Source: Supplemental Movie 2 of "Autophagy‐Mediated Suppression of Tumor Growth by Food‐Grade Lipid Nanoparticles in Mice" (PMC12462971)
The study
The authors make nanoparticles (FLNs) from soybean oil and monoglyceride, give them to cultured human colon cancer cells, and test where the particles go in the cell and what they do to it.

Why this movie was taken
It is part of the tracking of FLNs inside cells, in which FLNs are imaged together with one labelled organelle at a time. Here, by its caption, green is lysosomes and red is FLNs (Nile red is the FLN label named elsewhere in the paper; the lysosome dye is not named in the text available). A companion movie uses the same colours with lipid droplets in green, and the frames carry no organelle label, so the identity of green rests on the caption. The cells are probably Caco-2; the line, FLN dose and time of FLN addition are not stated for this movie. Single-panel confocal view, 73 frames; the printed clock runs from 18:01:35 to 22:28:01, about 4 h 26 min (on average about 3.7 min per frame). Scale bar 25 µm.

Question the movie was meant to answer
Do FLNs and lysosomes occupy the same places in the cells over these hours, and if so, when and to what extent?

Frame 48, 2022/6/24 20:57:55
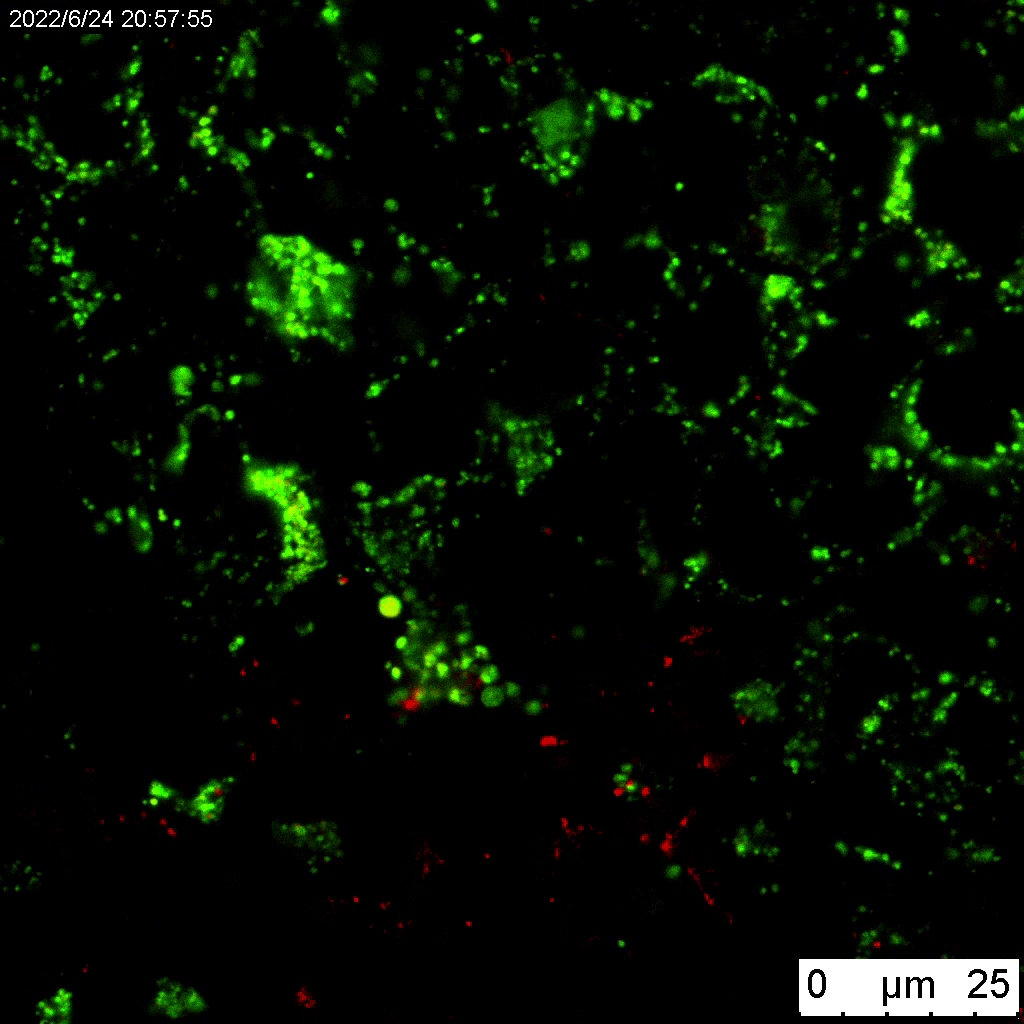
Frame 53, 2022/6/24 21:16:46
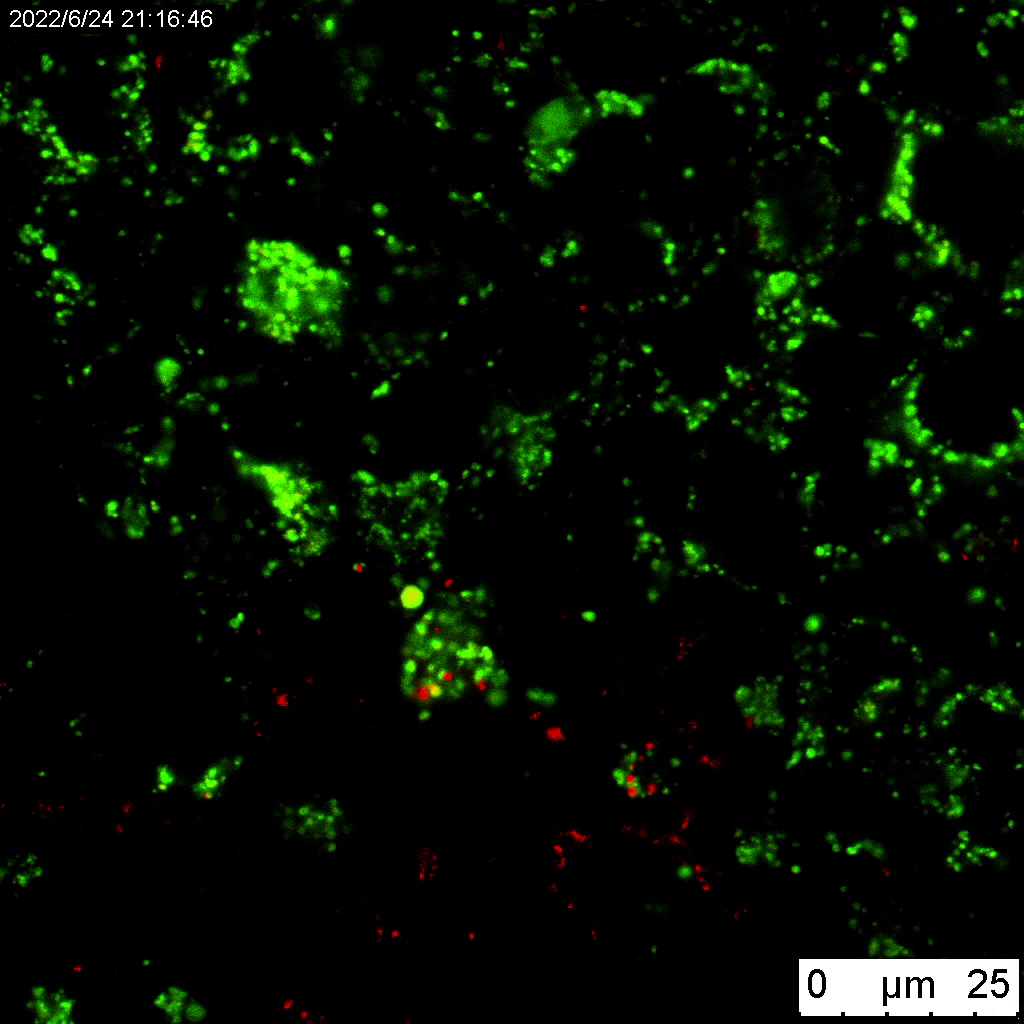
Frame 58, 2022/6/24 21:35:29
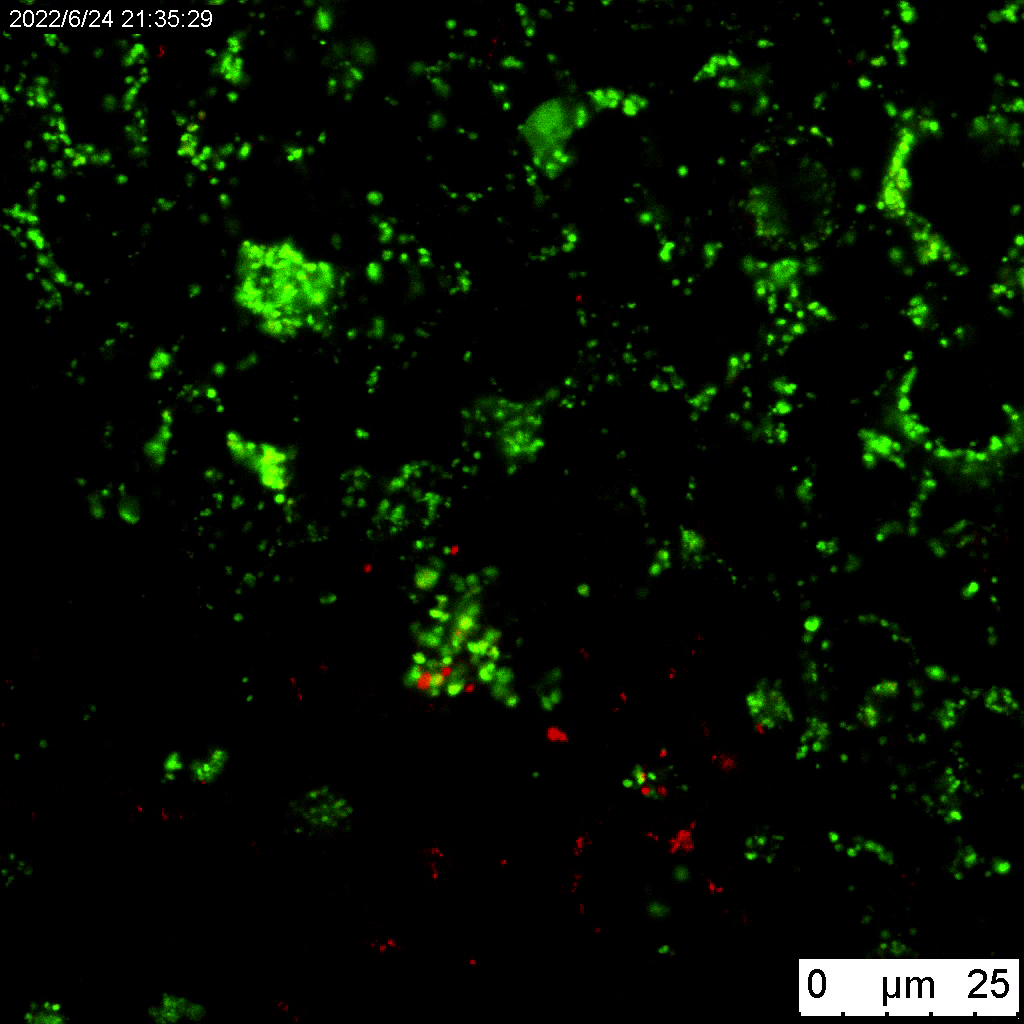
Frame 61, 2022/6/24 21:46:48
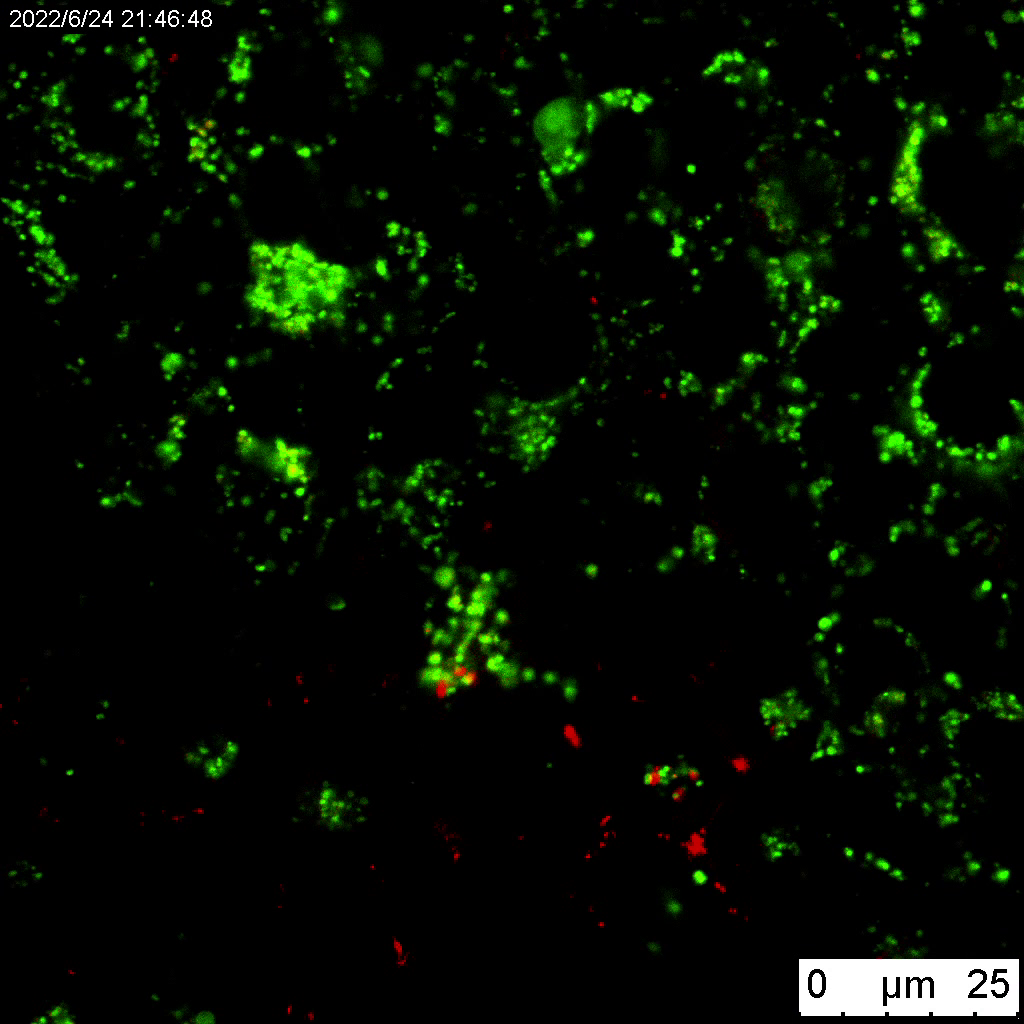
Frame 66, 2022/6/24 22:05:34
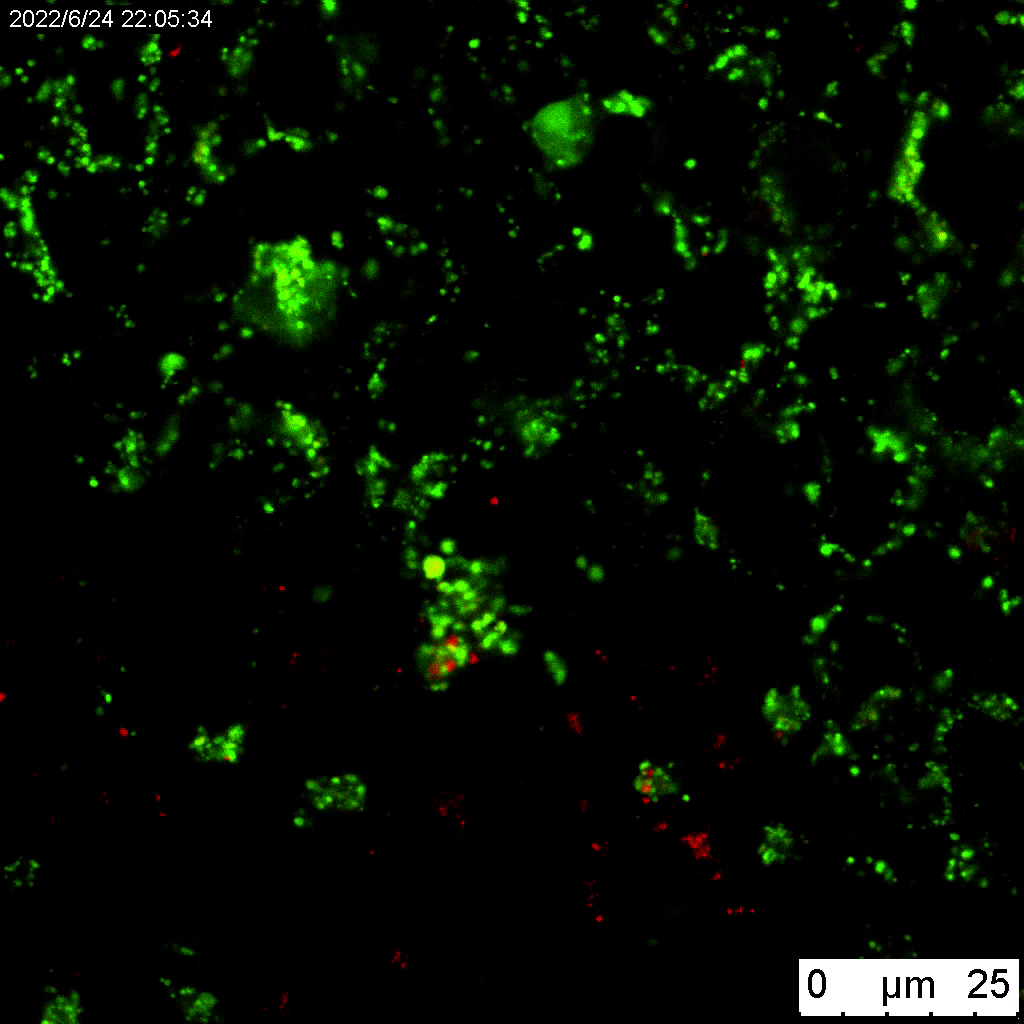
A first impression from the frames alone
FLN-only bodies persist among lysosomes for about 1.5 h, many staying unmixed. Frames: from 20:54 to the end, compact FLN-rich bodies, roughly the size of the smaller marked compartments, are interleaved with them. Several stay almost free of marker although they touch marked bodies; others overlap. Inference: these may be an FLN compartment that does not readily fuse with lysosomes (early endosome, lipid droplet, surface invagination). They could also be lysosomes that lost a pH-dependent marker after FLN loading, in which case overlap would underestimate delivery. Particles stacked above the cell are the simple alternative.

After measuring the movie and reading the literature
Some fat-particle clumps stay outside neighbouring lysosomes
In one cultured cell, and less clearly in one more cluster, a few clumps of fat particles sit beside lysosomes with little lysosome signal in them, which fits the paper's own report that most particles are not in lysosomes; the movie cannot show whether the clumps are inside the cell.

Are the particle clumps kept out of this cell's lysosomes, or waiting to enter them, or not inside the cell at all? The tests that would decide (z-stack, membrane label, surface quenching, LAMP1, endosome and droplet markers) do not exist for this cell, so the compartment stays unnamed.

What is seen: from frame 47 to 72, one contracting cell has red bodies at its gap-facing edge, among green lysosomes. Of 163 detections in the cluster, 61 are red-only, present in 22 of 26 frames and never more than four at once. They are about 1.5 um across, near lysosome size. Bleed-through of 0.17-0.19 cannot make them. Similar bodies recur at one other cluster (28 detections in 17 of 26 frames). They already touch this cell at frames 16-20, so frame 47 is not a beginning.

'Persist unmixed' is only partly right. The two longest tracks last about an hour, and their median green/red rises from about 0.25 to 0.41 and 0.46; a third stays dark for about 35 minutes. Red bodies in the gap stay without green, but green also rises at random places in the cluster, so crowding may explain the gain. Links are uncertain.

Whether red avoids green after frame 47 depends on how red is chosen. By red alone, 54 of 103 patches are below random, which is no avoidance. With saturated lysosomes removed it is 61 of 68, but that choice favours avoidance. Before frame 47 depletion is strong with every choice.

The red and green centroids drift together over frames 52-72, although step-by-step agreement is weak in y. Lysosomal red rises in this cell from 0.16 to about 0.30, against 0.17 to 0.21 in the upper field, so dye or particles reach some lysosomes. I favour slow, partial delivery (about 45%). Surface clumps are close behind (30%): the paper reports mostly surface particles at 2-4 h, and Figure 4A shows particles along membranes. Droplets are possible (15%); marker loss has no clear case.

The droplet movie has 82-99% of red area on green, but no lysosome label, so it cannot repeat the finding.

The general point is the paper's headline: 10-16% of particles with lysosomes, 74.1% with droplets at 4 h. Figure 1C uses this cell and matches frame 44. It is labelled 4 h, while the movie clock reads about 2 h 41 min from its start; the time of particle addition is not stated. The image of Figure S2 could not be opened. Dye transfer and colocalization pitfalls are known. What is left is the time course of a few unidentified bodies: low interest.

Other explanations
1. FLN clumps on the cell surface or in clefts, about 30%. For: similar red-only clumps lie in the gap; the paper says that at 2-4 h FLNs are mainly on the surface, about 20% internalised; Figure 4A shows red FLNs along membranes and cell borders. Against: nothing decisive; partial depletion of green under red suits a separate body at the same depth, inside or in a pocket.
2. Lipid droplets loaded with FLN or dye, about 15%. For: red lies on droplet marker in Movie 1; 74.1% in droplets at 4 h. Against: no droplet label here; Movie 1's red is mainly fine-grained in one round cell.
3. Lysosomes that lost a pH-dependent marker, about 5%. Against: dye not named in the passages read; no tracked body clearly goes from green to red-only, and the two longest tracks gain green. Linking is weak, so this is not excluded.
4. Bleed-through, channel shift or display, under 5%: cannot produce red-only bodies, but bleed-through and saturation inflate yellow.

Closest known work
PMC12462971 (source, opened): nearest. Same cell and same general point, most FLN signal outside lysosomes. Left as new: only the time course of a few single bodies.
PMC4355425 (passages opened): Nile red from polymer particles enters PC3 cells mainly by contact transfer, and its vesicles are not early endosomes. Differs in particle, cell and lack of persistence beside lysosomes; warns that red need not mean particle.
PMC9618187 (passages opened): pitfalls of lysosome colocalization, including saturation, slice thickness and delivery times of 15 min to hours. Differs: silica, macrophages.
PMC5707566 (passages opened): Nile red corn-oil emulsions in Caco-2; no lysosome label in the passages read.

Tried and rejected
Bleed-through, channel shift and blank frames. A fixed-threshold object list that merges touching bodies was replaced by watershed and registered tracking. My first random-placement test suggested no exclusion after frame 47, but its patches included yellow saturated lysosomes; four selections show that the answer depends on selection, so I no longer claim absence of exclusion, nor exclusion. Loss of green from tracked bodies: no clear case found. Other searches gave no closer match in titles and abstracts.

